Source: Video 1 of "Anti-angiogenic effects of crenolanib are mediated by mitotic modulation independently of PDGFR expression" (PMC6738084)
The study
The authors test what crenolanib, a tyrosine kinase inhibitor designed against PDGFR and also acting on FLT3, does to human endothelial cells, tumour cells, fibroblasts and pericytes in culture, and to tumours and vessels on the chicken chorioallantoic membrane.

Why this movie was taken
It belongs to a set of six in which human umbilical vein endothelial cells (HUVEC) and human pericytes are cultured in Matrigel, separately or together, with vehicle or 5 µM crenolanib. From the text and file order this is HUVEC alone in vehicle (DMSO, 0.024%); the frames carry no label, so the treatment is inferred. Green should be CellTracker dye in HUVEC; the red channel is for pericytes, not expected here. The paper's descriptions of the dye colours disagree. Live confocal imaging, single panel, about 10 h. The caption says one frame per hour, which does not fit the file's 96 frames, so the interval is uncertain. No scale bar.

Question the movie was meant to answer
How do endothelial cells without pericytes or drug behave and arrange themselves in Matrigel over this period?

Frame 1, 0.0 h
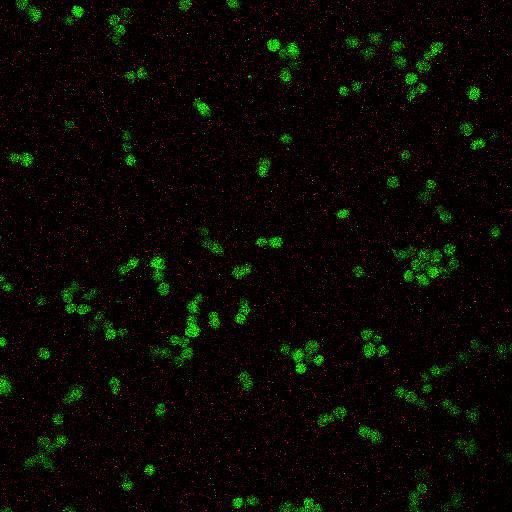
Endothelial cells from the umbilical vein have been placed in Matrigel, a basement-membrane gel rich in laminin and collagen IV, and have barely begun to organise. In such gels, HUVEC normally bind the matrix through integrins, extend actin-driven protrusions, pull on the gel and on each other, and join through VE-cadherin contacts into cords that mimic early capillary assembly, usually within hours. Pericytes would ordinarily join and stabilise such cords. Here the pericyte channel holds scattered noise and a faint ghost of the same endothelial cells, probably dye bleed-through, but no cells of its own. That fits an endothelial-only culture, so the movie asks how far these cells get alone, presumably in vehicle, as a baseline for crenolanib.

At this point most cells are compact and rounded, as expected soon after detachment and seeding, with no clear long protrusions. They sit singly, in pairs, in short chains and in a few clumps, the largest holding a dozen or more cells. These groups may be early adhesions or incompletely separated cells from seeding; one frame cannot tell. The few elongated profiles could be touching pairs or cells starting to spread. CellTracker fills the cytoplasm and reports cell position and shape, not junctions, and the dimmer, blurred cells probably lie outside the focal plane. No connected network exists yet.

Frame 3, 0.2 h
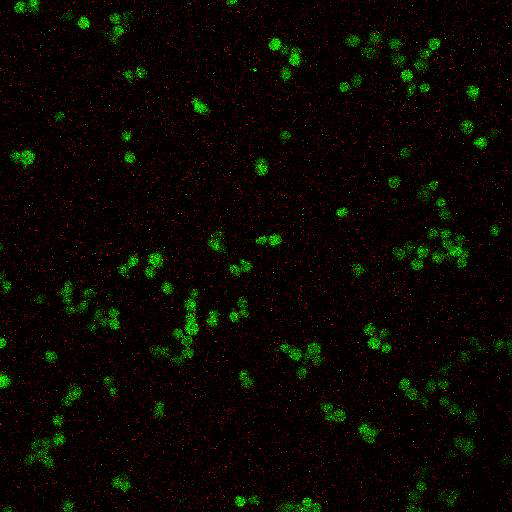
The endothelial cells are already changing neighbours while still rounded, so contacts at this stage look loose and reversible. The largest clump has opened up: cells packed together at the start now form a looser row on one side and a tighter knot on the other. Elsewhere contacts form: near the bottom left, a lone cell closed a gap of more than one cell diameter to reach its neighbour, and they now touch. Nearby cells move in different directions, so stage drift alone cannot explain this.

No long protrusions are evident. Short, dim extensions could pull on the gel unseen, but settling or local gel movement could also carry round cells. A cell-diameter shift in about 12 minutes would be fast for HUVEC crawling, so either passive motion contributes or the true interval is longer. The loosening clump suggests that at least some starting groups were not yet held by firm VE-cadherin junctions. No cords have formed.

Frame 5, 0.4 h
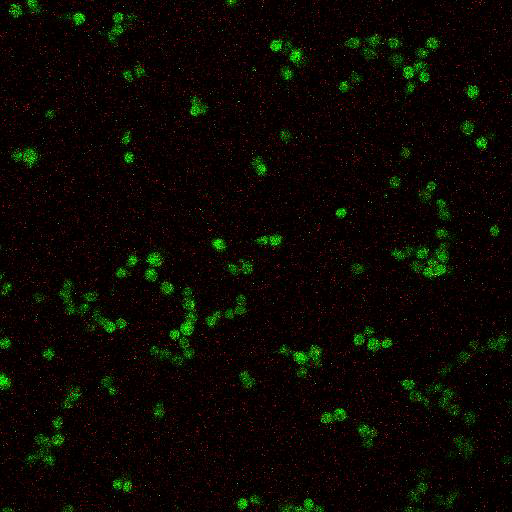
The endothelial cells are now joining end to end while still rounded, so early grouping here favours short files as well as clumps. Near the centre-left, a cell and a neighbouring cluster close their gap and line up in one row, which holds. Further left, a loose group straightens into a short file continuing a neighbouring chain.

Contacts also remain flexible: in a four-cell group right of centre, an outer cell swings around its neighbour without leaving. Partners that pivot yet stay together suggest adhesion beyond chance touching, though the dye cannot show VE-cadherin. The big clump's brightest cells move together by more than a cell diameter and pack tighter, leaving one cell bridging toward the pair above. This corrects the impression that the clump was simply coming apart.

Faint tapering extends from a few cells, perhaps protrusions pulling on neighbours or gel, but close to noise. Passive settling could still contribute. The files remain separate.

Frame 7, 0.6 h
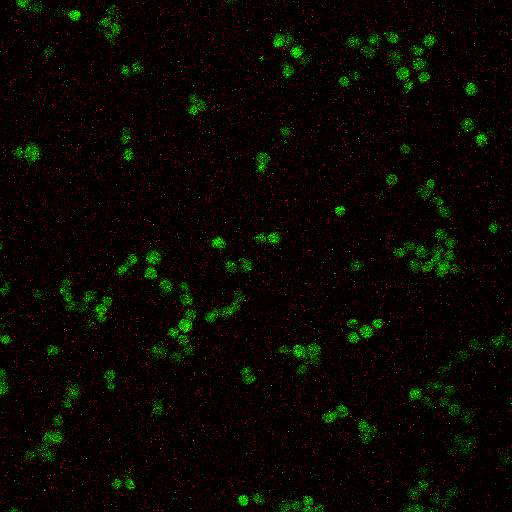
The endothelial cells are still rounded and still rearranging, but some contacts are tightening. The centre-left row has gone from beaded cells to one smooth, curved band with hard-to-see borders, present for two frames. The cells may be flattening against one another as adhesion spreads, though the dye fills cytoplasm and cannot show a junction.

Other groups are less settled. The short file to the left, which I described as straightening, has since folded into a compact upright knot beside the neighbouring chain, so that alignment was temporary. The big clump, which had packed tighter, loosens again into separate cells that now meet those above it. The four-cell group keeps its members while they swing around one another.

One dim cell near the upper left appears to travel about five cell diameters while its neighbours hardly move. If it is the same cell, that is too fast for crawling over 12 minutes, suggesting a weakly anchored cell or a longer interval. No long protrusions are clear.

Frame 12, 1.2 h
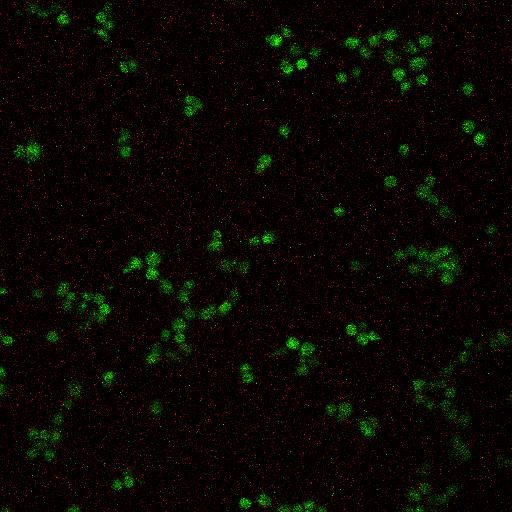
The endothelial cells keep rearranging within their groups while still rounded, and the files now begin to meet. The centre-left row has reached the neighbouring chain, so together they outline a loose branch, though the contact is too recent to call stable. The row has also returned to distinct beads, so I read its smooth band too strongly as tightening adhesion.

Elsewhere the big clump draws in the cells above it and flattens into a broader band, while the lower-left cluster opens into a ring of separate cells. The four-cell group still pivots without losing members.

Most isolated cells on the right barely shift over this half hour, whereas grouped cells move a diameter or so. That argues against bulk gel flow and suggests that neighbours pull on or crawl over one another, probably by actomyosin contraction through reversible contacts. A dim taper beside the central trio persists throughout, but could be a protrusion or an out-of-focus cell. No elongated cords have formed.

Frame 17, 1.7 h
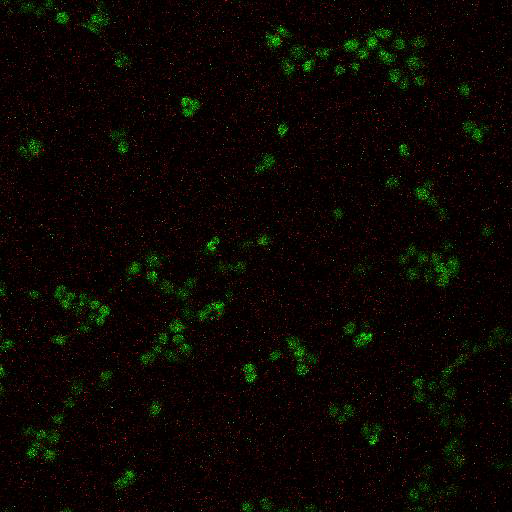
The endothelial cells are closing gaps within and between groups while most stay rounded, so this is still assembly mainly by packing rather than by spreading into cords. At far left, the knot and its neighbouring chain draw together into one slanting row. Along the top right, the two loose groups edge toward each other. The centre-left row shortens and bunches up, while its link to the branch persists only as a dim cell. Actomyosin pulling through cell contacts would fit such shortening, but cells rolling into a knot would look similar.

The first reach across a gap also appears. At upper left, a very thin thread strengthens between a close pair and the corner cluster, and by the end it spans the whole gap while the pair edges toward the cluster. It is probably an actin-driven process, though which side sent it cannot be told.

At lower right, a dim, dotted diagonal file fills in and stays nearly continuous through the second half of this interval. It is the best candidate for an early cord, though it may lie out of focus, where blur could hide gaps. The big clump again opens into a loose arc beside a tight knot. The taper beside the central trio now resolves into a separate round cell, so it was probably not a protrusion.

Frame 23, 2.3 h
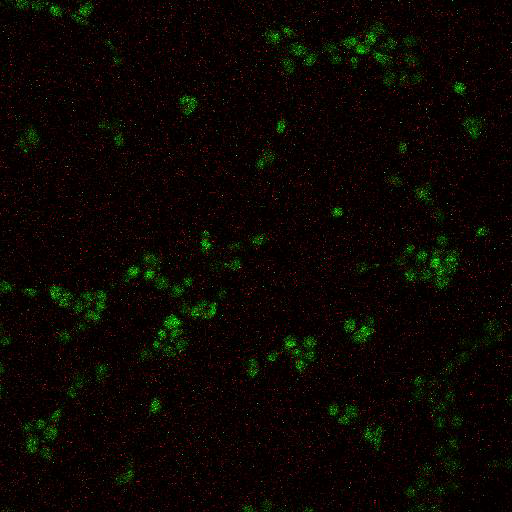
Some endothelial cells are now changing shape around thin processes, while most remain rounded and still gather by packing. At upper left, the close pair joined by a thread to the corner cluster narrows into a single-looking spindle pulled out along that line. The thread spans the gap until about 2.1 h, then dims and breaks into segments as the spindle thins. This is the clearest protrusion so far, probably actin-driven and gripping the matrix; the dye shows continuity with the cluster but no junction. A dim cell left of the big clump also shows a short process pointing at it, visible only at the end.

The loose ring beneath the central row packs into a tight knot as its trailing cell fades. The lower-left cluster does not tighten in this way; its outermost cell stays attached and begins to point up the chain. The far-left row splits into a compact pair and a rounded group, so it did not hold as a file. Reversible contacts under actomyosin tension would explain these different outcomes.

The lower-right diagonal file looks dimmer and more broken, which weakens my case for an early cord, although focus may contribute.

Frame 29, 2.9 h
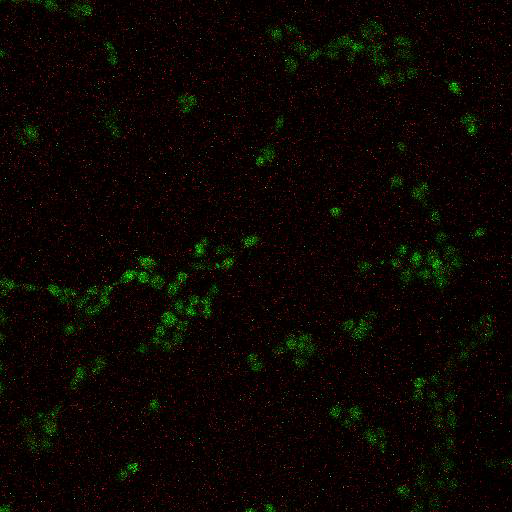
The endothelial cells have begun to link neighbouring groups through thin processes, the clearest step yet from packing toward cord formation. The leftmost cell of the central row, just above the branch, extends a faint taper toward the far-left chain. It spans the gap by about the middle of the interval, persists, and then broadens as the two groups draw closer. The dim cell farther left also elongates, making a nearly continuous branch to the field edge. At lower left, the outermost cell of the cluster tapers toward the cells strung out above it. An actin-rich protrusion that grips its partner and then shortens under myosin tension would explain this order, though the dye cannot show a junction.

Below the central row, two knots meet through a bridging cell, while several groups arrange around dark centres. These could be early hollows, but rounded cells sectioned in one plane would look similar, so I would not call them lumens.

Bridging is selective: the upper-left thread is gone and its spindle has shortened into a stubby rod short of the cluster, so that process evidently did not hold. Most isolated cells remain rounded.

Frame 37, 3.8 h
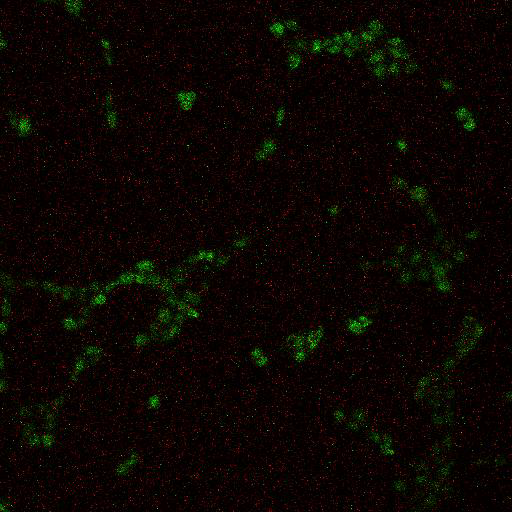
The endothelial cells are now merging files into a branched cord, so elongation and adhesion are overtaking packing in the largest group. The central row draws into a smooth arch joined to the left chain by about the middle of the interval, and it stays continuous. The trio above its right end closes in but stays only dimly connected, while a single cell below the chain gains a tapering connection to a neighbour. Stretched, less beaded cells suggest actomyosin tension along lasting contacts, though the dye cannot show VE-cadherin.

Processes also extend across gaps elsewhere. Two upper-left cells thin and point toward each other without clearly touching, and a cell above the big clump sends a dim streak down to it. The lower-right file consolidates into a band at its upper end, partly restoring my case for a cord there. The cells of that upper end line a dark centre over several frames, but its contrast is shallow and a ring of cells around gel would look the same.

The small ring beside the arch fills in, which argues against that dark centre being a stable lumen. Several isolated cells remain rounded, so elongation is concentrated where neighbours are within reach.

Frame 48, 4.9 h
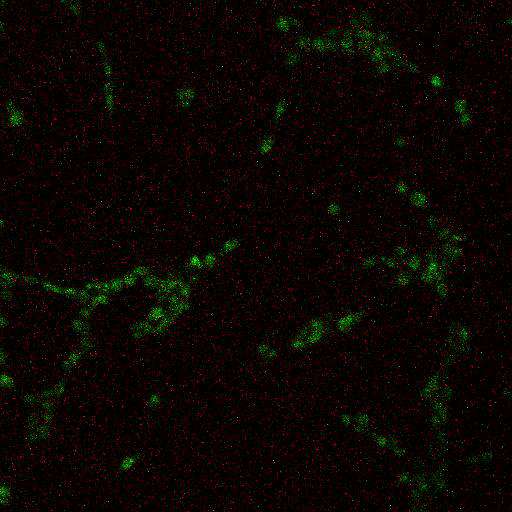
The endothelial cells are turning separate groups into a branched network, with tension apparently pulling cells into line. In the largest structure, the lone cell and the trio below the left chain stretch and close their gaps one after another, so a beaded side branch now runs from the arch almost unbroken to the lower-left cluster. The chain above it narrows and straightens, as expected of a cord under actomyosin pull that is anchored at both ends.

Reaching across gaps now succeeds elsewhere: the two upper-left cells lengthen until they form a nearly continuous line from mid-interval onward. The central cluster becomes a spindle pointing at the neighbouring group, which elongates along the same axis and approaches. The two are aligned before they touch; from about 4.6 h a faint bridge spans the gap, still weak and uneven at the end. Alignment ahead of contact suggests guidance through strained matrix, but thin out-of-focus processes or chemical cues could do the same. The big clump likewise tapers toward an approaching cell.

The trio at the arch's right end remains beaded and only dimly connected. Isolated cells stay round.

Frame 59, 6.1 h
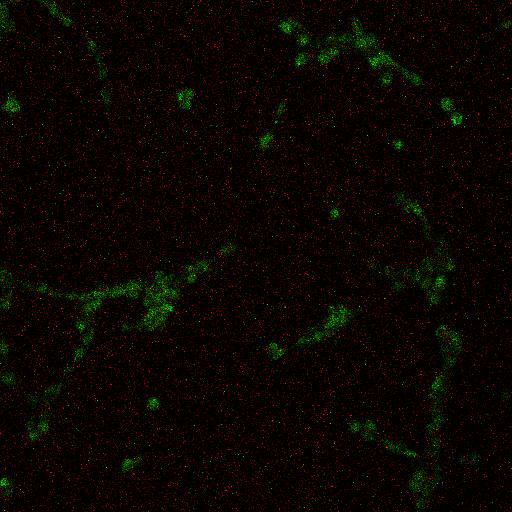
The endothelial network is now pulling taut, and its cells are gathering into dense junction points joined by thinner cords. The central arch gradually flattens into a nearly straight band, while the loose cells beneath its right end pack into a compact node. A cord shortening under actomyosin tension between anchored ends would do this, though gel deformation could contribute.

Aligned neighbours now meet. The central spindle and pair fuse early and stay joined, then gather at one end with a tail pointing to the remaining small cluster, which supports my reading of their alignment as an approach. In the top-right group, a taper takes in the lone cell, forming a smooth process that still falls short of the next pair. The lower-right file becomes an almost continuous cord, and a neighbouring diagonal file extends to its edge, strengthening the case for a cord there.

Tension may also strain links: the lower-left side branch thins and becomes patchy, although focus could contribute. Several isolated cells remain rounded.

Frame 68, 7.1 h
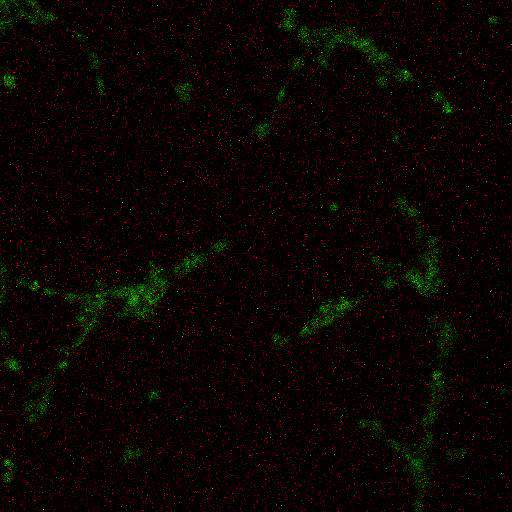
The endothelial cells are now shortening their links, and the nodes are drawing together as if the network were under contractile load. In the central structure, the right-hand node closes steadily on the side-branch junction, shortening the cord between them. The loose cells beyond the node fuse into a spindle, and the lower-left cluster moves toward the junction by more than the slight upward drift shared by isolated cells. Actomyosin pulling against contacts and matrix would explain this. The left arm meanwhile turns from a smooth strand into spaced beads, so stress may be thinning it, though dimming elsewhere suggests focus also contributes.

At lower right, the diagonal file and vertical cord blend into a three-armed junction. The top-right group smooths into an arch, but its taper retracts into a rounded cell without convincingly reaching the next pair. Below the other end of that arch, two cells line up with it as a beaded leg, so it recruits on one side while failing on the other.

The central spindle now tapers toward the node formed by the big clump, on the right of the field, rather than mainly toward the small cluster, so its orientation is still changing. Isolated cells remain rounded.

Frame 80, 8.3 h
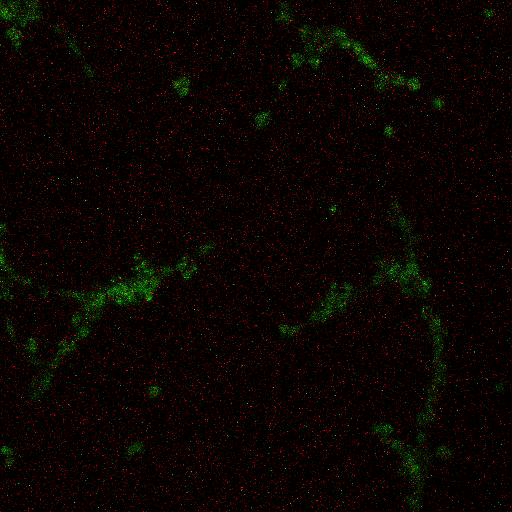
The endothelial network keeps contracting, with cells recruited into some branches while other links stretch and weaken. The central right-hand node draws into the side-branch junction, forming one oblique band, while the spindle beyond it shortens and rounds up. The lower-left cluster continues toward the junction beyond the slight upward drift. Its branch stays connected but becomes beaded, and a nearby lone cell closes in on the cluster and extends a faint process toward it. The left arm's outer beads shift toward the field edge, leaving a dim gap, so opposing pulls may be straining that arm, though focus could exaggerate the break.

On the right, loose cells gather into the node as the long cord's upper end closes most of its gap. The central spindle broadens and shortens, with only faint signal toward the node. One of the top-right pair joins the arch, so that apparent failed reach was only temporary; a lone upper-left cell joins the corner cluster. Actomyosin tension plus migration would explain this, but isolated cells elsewhere stay rounded.

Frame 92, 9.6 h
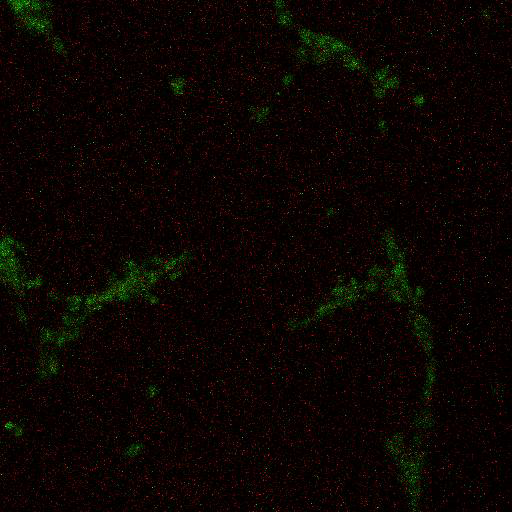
The endothelial cells now complete some links while others thin or part, leaving short, thick branched structures rather than one continuous network. On the right, the central spindle keeps a faint bridge to the right-hand node and then closes on it, firmly only from about 9.3 h, with its former tail cluster drawn out into a taper. The long cord's upper end joins the same node early in the interval and stays joined, and a dim single cell is taken into the junction at its foot. The cord's lower part becomes thin and patchy, which focus could exaggerate.

The left arm parts without a clear snap. Its thin bridge fades to near background by about 9 h, a bead in mid-gap is taken into the edge cluster, which thickens, and a gap of about one cell diameter is left. The facing ends do not spring apart, and the edge cluster's leading cell then pushes back into the gap. Contractile load on a weak link could still be the cause; in other Matrigel cultures, including HUVEC, long narrow clusters break and retract (PMC6834294). The nearby lone cell meanwhile merges with the lower-left cluster, and the upper-left file is absorbed into the corner group. In the top-right arch, the end cells round into a knot almost detached from it, so that recruitment was not secure.

Several isolated cells hardly move and stay rounded. HUVEC alone thus assemble cords here, but many links remain unstable; whether pericytes would stabilise them needs the co-culture movies.

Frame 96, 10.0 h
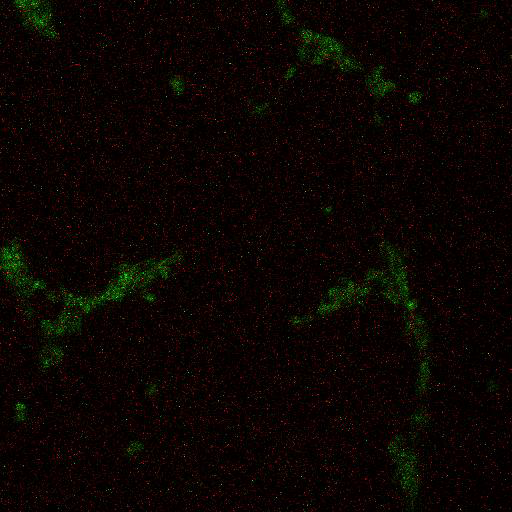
The endothelial cells are still pulling on and repairing the network, with the parted left arm now nearly rejoined. The edge cluster's leading cells and the central structure's dim end cells close most of the gap, leaving a faint beaded bridge, while the structure's far tip draws in. Cells can thus span a failed link again, probably by protrusion and contraction, though contact is unproven.

Recruitment also continues. The pair below the lower-left branch swings upright and advances toward it by more than a cell diameter, while other isolated cells barely move. The branch's end group rounds up across a thin gap, briefly looking hollow before reading as two cells, so I would not call it a lumen.

On the right, the upper tip shortens toward the node, a neighbouring cell joins the long cord, and the lower cord stays patchy. Thus HUVEC alone form cords by this stage, but the links remain dynamic, with no evidence of a stable, continuous network.

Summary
Endothelial cells alone turned scattered, rounded cells into a few thick, branched cords by contact, reaching and pulling. Up to about 2 h most stayed round and kept swapping places within loose files and clumps, so early contacts were reversible. The first thin thread crossed a gap by about 1.6 h and broke after 2.1 h; by 2.9 h other processes had linked neighbouring groups. Between 3.8 and 6.1 h files stretched, aligned and merged into smooth cords. From 6.1 h cords shortened and cells gathered into nodes, while the central spindle turned toward the right-hand structure's node and joined it firmly from about 9.3 h. The left arm became beaded at 7.1 h, lost its continuous link by about 9 h and was nearly bridged again at 10.0 h. Separate bright groups fell from 67 to 21.

The likely machinery is integrin grip on the gel, actin protrusion, myosin II contraction and VE-cadherin adhesion. In other work, HUVEC reorganise Matrigel as they form networks; on synthetic fibres, blocking actin or myosin stopped endothelial networks, and removing calcium, which cadherins need, broke them up (PMC6327038). CellTracker shows only cell bodies, so none of this was seen directly. The hours depend on an uncertain frame interval.

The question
The movie answers the question partly. HUVEC without pericytes can assemble multicellular cords: separate round cells at 0.0 h become linked files at 2.9 h, branched cords at 7.1 h and fewer, thicker structures at 10.0 h. These cords do not form one stable network; links shorten, thin, part and are partly rebuilt, and several isolated cells never join. No convincing lumen appears: cells at the upper end of the right cord lined a dark centre on and off between about 3.3 and 5.5 h, but it did not last.

The limits are a single field and focal plane, dimming and patchy signal that could mimic gaps, uncertain timing and an inferred vehicle treatment. In the companion endothelial-only movie, presumably with crenolanib, most cells stay separate, but it starts with about half the cell-covered area, so density could explain much of that. What pericytes or crenolanib change needs matched densities and replicates.

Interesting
1. Separated groups pointed at each other before touching: the central spindle and its neighbour were aligned by 4.2 h, faintly bridged from 4.6 h and merged by about 5.2 h. Strained matrix may guide them, but hidden processes or chemical cues are possible. Confidence in the order is moderate, in the cause low. Bead-tracked gel strain, with and without blebbistatin, plus a membrane label, would test this.

2. The left arm beaded, parted and then nearly closed, yet its facing ends did not spring apart. Cords may lose a link when one cell changes sides, and be rebuilt, rather than snapping under tension. Confidence is moderate, because focus could exaggerate gaps. Z-stacks with VE-cadherin and actin reporters, and laser cutting of cords, would separate recoil from cell exchange and defocus.

3. Isolated cells mostly stayed round. The lone cell above the central spindle shrank to about half its area and kept about a sixth of its brightness, while the overall signal kept about a third. Elongation may need neighbours within mechanical or paracrine reach, or lone cells may be less viable. Not all were immobile: one compact pair at the left edge travelled several cell diameters and joined the corner cluster by 8.3 h. Confidence is moderate for the rounding and low for the cause, since bleaching, dye loss and focus also dim cells. Density series, conditioned medium and a live caspase reporter would distinguish these.

